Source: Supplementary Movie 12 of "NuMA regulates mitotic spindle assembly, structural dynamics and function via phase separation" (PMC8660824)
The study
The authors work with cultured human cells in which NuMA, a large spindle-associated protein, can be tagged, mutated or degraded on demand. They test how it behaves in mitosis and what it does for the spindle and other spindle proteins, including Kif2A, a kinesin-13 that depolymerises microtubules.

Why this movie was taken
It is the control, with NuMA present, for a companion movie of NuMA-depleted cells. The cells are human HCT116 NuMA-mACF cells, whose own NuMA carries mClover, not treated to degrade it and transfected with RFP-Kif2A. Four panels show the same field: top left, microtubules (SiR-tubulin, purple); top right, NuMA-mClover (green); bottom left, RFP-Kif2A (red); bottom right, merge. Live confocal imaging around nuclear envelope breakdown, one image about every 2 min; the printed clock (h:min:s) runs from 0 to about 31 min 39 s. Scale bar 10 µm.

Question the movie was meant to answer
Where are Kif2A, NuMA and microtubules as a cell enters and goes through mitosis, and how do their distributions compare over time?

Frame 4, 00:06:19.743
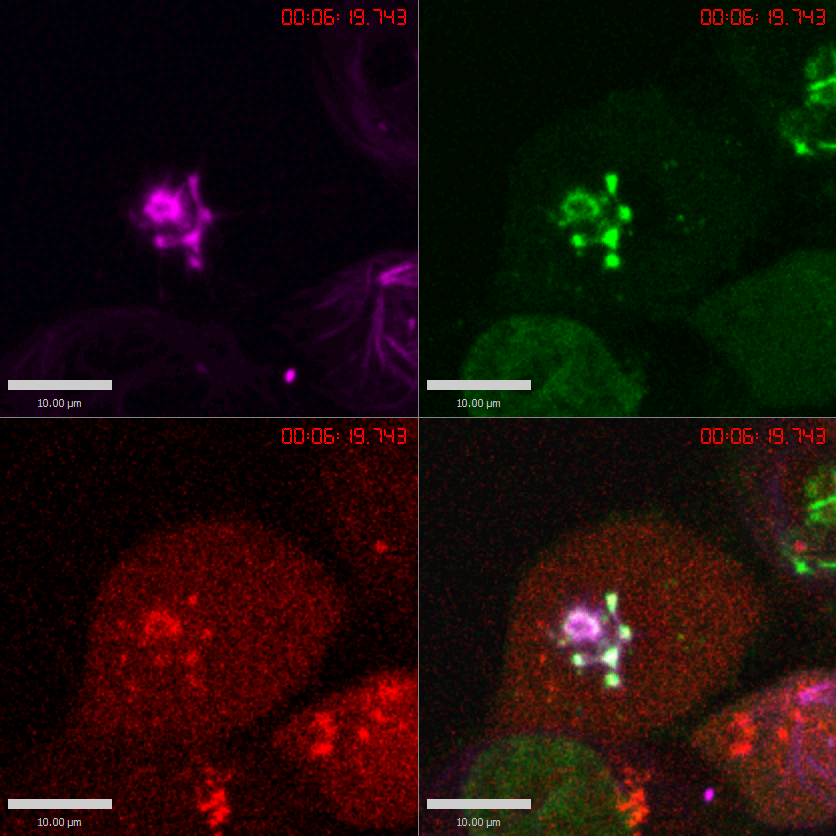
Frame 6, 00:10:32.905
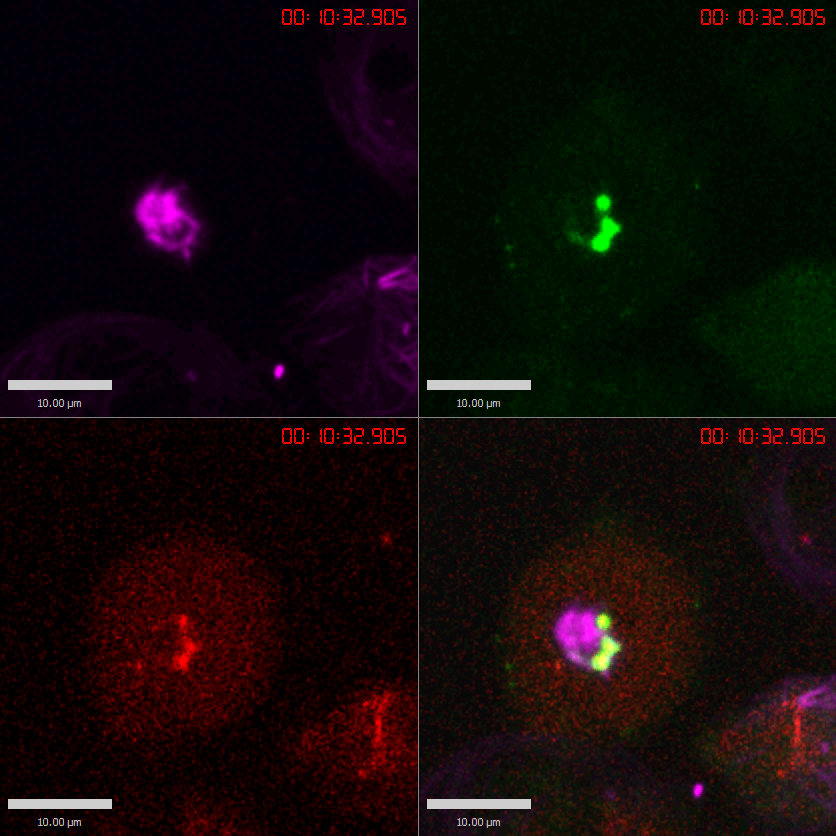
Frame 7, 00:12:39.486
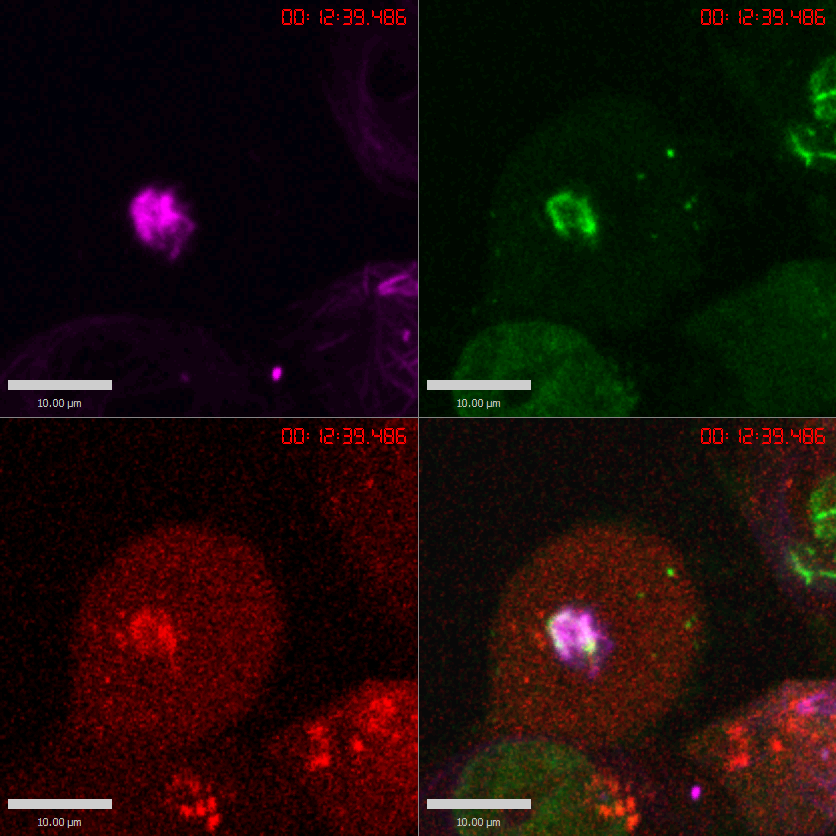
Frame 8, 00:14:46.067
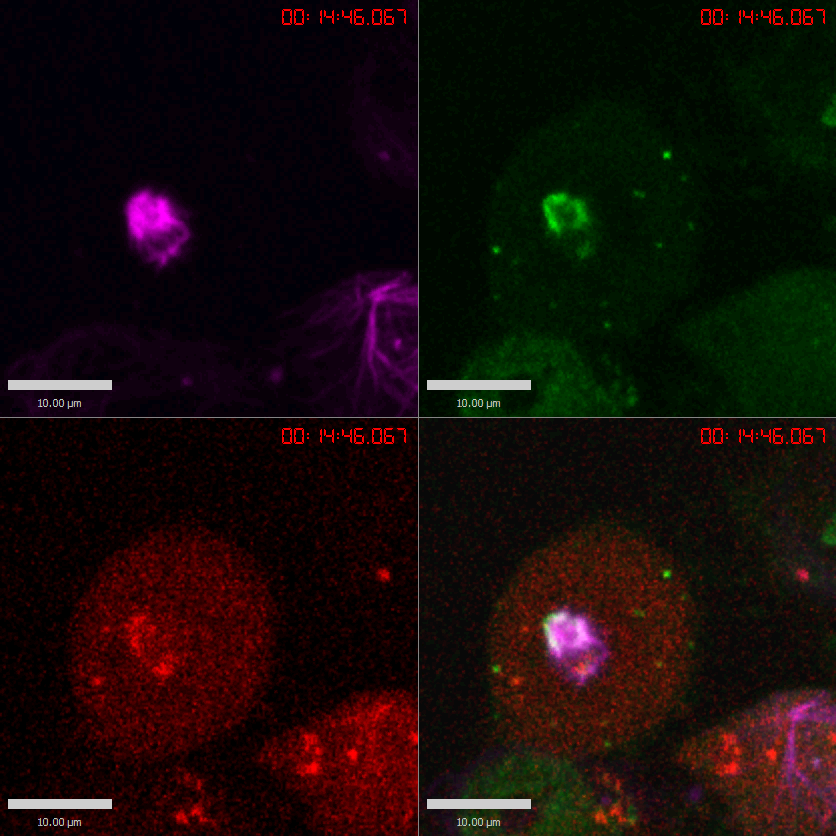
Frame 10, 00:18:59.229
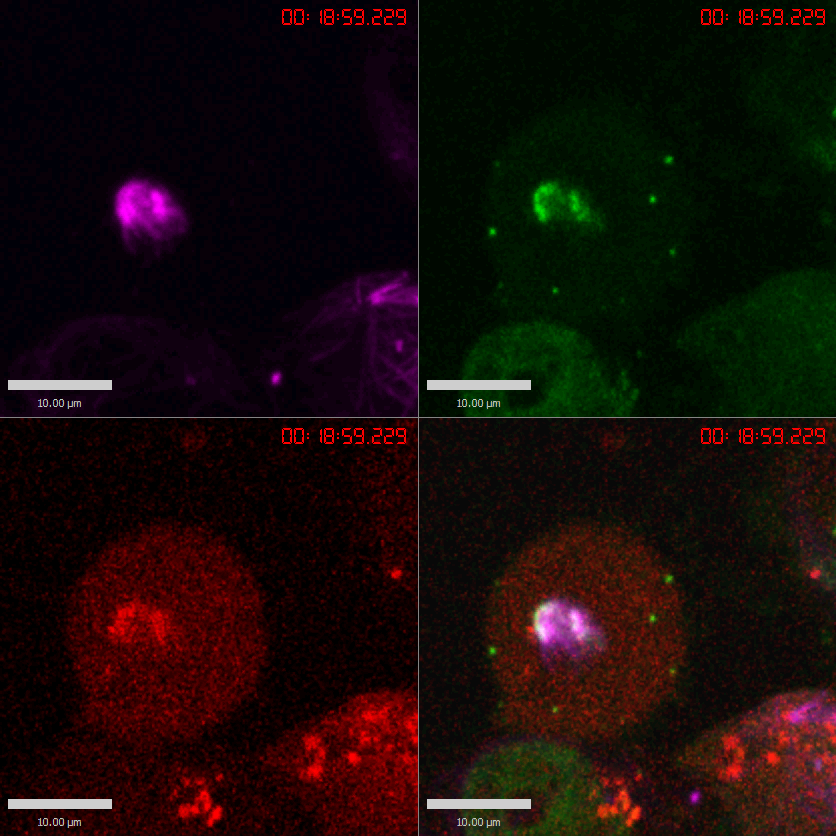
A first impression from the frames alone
The two poles may have different origins: the ring becomes a hollow pole, the scattered foci become a solid one. Seen: a tubulin-rich NuMA ring appears by 4 min and seems continuous with the later arch, the C-shaped cap and the final pole where NuMA rings a dim centre. The separate NuMA foci lie on the side of the ring from which the other limb, the middle cluster and the far cluster later emerge, and that end finishes as a filled spot. Inference: one pole may be organised around a centrosome, or both centrosomes, while the other is assembled mostly from gathered minus-end clusters. If so, NuMA-driven clustering would build a second pole late, which would explain why it focuses about 8 to 10 min after the first looks coherent. The notes treat the hollow pole alone and do not link pole shape to lineage. The poles may instead be identical and viewed at different tilts.

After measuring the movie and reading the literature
One hollow, one filled spindle pole, cause unproven
In one dividing human cell one spindle pole looks like a small ring and the other like a filled spot, but the displayed depth changes between frames and colours at the crucial moment and no centrosome marker was used, so the movie cannot show that the two poles have different origins.

The test this claim needs most, centrioles followed with NuMA in full stacks, cannot be run on these files. The claim that a ring becomes one pole and foci the other is therefore untested, and rests on 1 cell in 1 of 4 NuMA-positive movies.

The pole contrast itself is real. In frames 12-16 the left pole has a dim NuMA centre in 5 of 5 frames (centre/ring 0.78-0.97) and the right is filled in 5 of 5 (1.20-1.71). Clipping affects only frame 16. Tubulin and Kif2A barely share the dim centre. Integrated NuMA ends similar, right/left 0.84-0.86, though earlier frames vary from 0.42.

The link from early structures to late poles fails at frames 5-7. With foci excluded, ring NuMA falls from 4.39 to 1.84 times cytoplasm in frame 6 and returns to 3.96, while tubulin on the ring is unchanged. Neighbouring cells dim in green and red but not in tubulin. The movie thus shows different planes in different colours. In frame 3 red alone is displaced, and Kif2A lacks the ring. So ring and foci are at different depths, and joining them across frames is unsafe. Later the right limb opens from the ring's own right side.

I favour viewing geometry, a tilted spindle coming to lie flat, at about 60%. This is inference. Against it, the contrast lasts five frames in common images, two references show no plane jump then, and no pole switches look with depth. In Movie 3, the same line, both poles are filled in 9 of 9 frames, so a hollow pole is not the usual look; but that cell starts with two poles, not a ring. Its foci join both poles by eye, which speaks against foci building just one. HeLa Movies 9 and 10 do not show the pattern but are coarse tests; in Movie 10 a single pole varies from 0.72 to 1.34.

The paper prints this cell in Fig. 6d, including the mismatched frame. Supplementary Fig. 5b shows asters merging into two poles, and Supplementary Fig. 7c shows one ring-like and one filled pole in another cell, without comment. The nearest known work describes NuMA aggregates forming two poles in acentrosomal cells and NuMA enrichment at acentriolar poles in one-centrosome cells.

What is left is a real contrast in one cell of unproven cause. The lineage story arises from frames whose planes do not match; I give it about 7%.

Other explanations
1. Both centrosomes near the ring at breakdown, one later leaving with part of the ring (about 17%; compatible with tilt). For: the right limb opens from the ring in frames 8-10. In Movie 10 nearby tubulin spots precede two poles (by eye). Against: a single ring; no marker.
2. A real difference in NuMA packing between two centrosomal poles (about 10%). For: lasts five frames; seen also in Supplementary Fig. 7c. Against: no stack.
3. The reader's idea, ring pole centrosomal and solid pole built from foci (about 8%). For: foci lie on the side of the later right pole, it focuses last, its peak NuMA is higher in frames 15-16 (244 and 255 against 231 and 237). Against: broken track; Movie 3 foci go to both poles; integrated NuMA is not higher on the right, whereas one-centrosome cells enrich NuMA at the acentriolar pole (PMC12669695). That comparison is weak, being planes against a different experiment.
4. A centrosome among the foci (about 5%). For: two Kif2A/NuMA foci with asters are seen in frame 2 before the ring is. Against: 3-4 asters; Kif2A also clumps in neighbours.
Pure display artefact: rejected for the pole contrast, accepted for the frame 3 and 6 channel mismatch.

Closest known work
Nearest: PMC10739159 (opened; review of Chinen et al. 2020, which was not available). In centrinone-treated acentrosomal human cells NuMA aggregates organise asters, assemble into two nearby structures in one radial array, then separate into a bipolar spindle. Same: foci, compact radial array, late bipolarity. Different: no centrosomes; no hollow/filled poles.
PMC12669695 (opened): cells with one centrosome have more, less dynamic NuMA at the pole without centrioles. Same: asymmetry tied to centrioles. Different: drug-imposed; amount, not ring versus spot, and not lineage.
PMC8660824 (source, opened): droplets and asters are sorted into poles.
PMC11252449 and PMC2719800 (abstracts only): centrosome-age spindle asymmetry; early multipolar spindles.
Left as new: only the untested link between ring or foci and final pole shape, in one cell.

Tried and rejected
Tracking foci through frames 5-7: plane changes. First ring measure: contaminated by foci, failed to separate frames 3 and 6; replaced by the left-half measure. Hole area at fixed threshold: zero even at the visibly hollow frame 16 pole. A steadily rising plane to explain frames 15-16: tubulin and red top-right references fall, but the lower-left nucleus and red bottom cluster do not, so withdrawn. Clipping as the cause of the solid pole: no clipped pixels in frames 12-15, rejected. Strict equality of Movie 3 poles: similar at frame 15 (179k and 190k) but 126k and 153k at frame 60, and the lower pole was ahead at frame 5 (123k and 81k). Movie 9: mixed ratios 0.93-1.25 for poles in frames 9-14, too coarse to call hollow or filled. Movie 10 pole test invalid: the box caught a neighbouring nucleus; one valid pole ranged from 0.72 to 1.34, so ratios can vary within one pole. Kif2A as centriole marker: rejected.

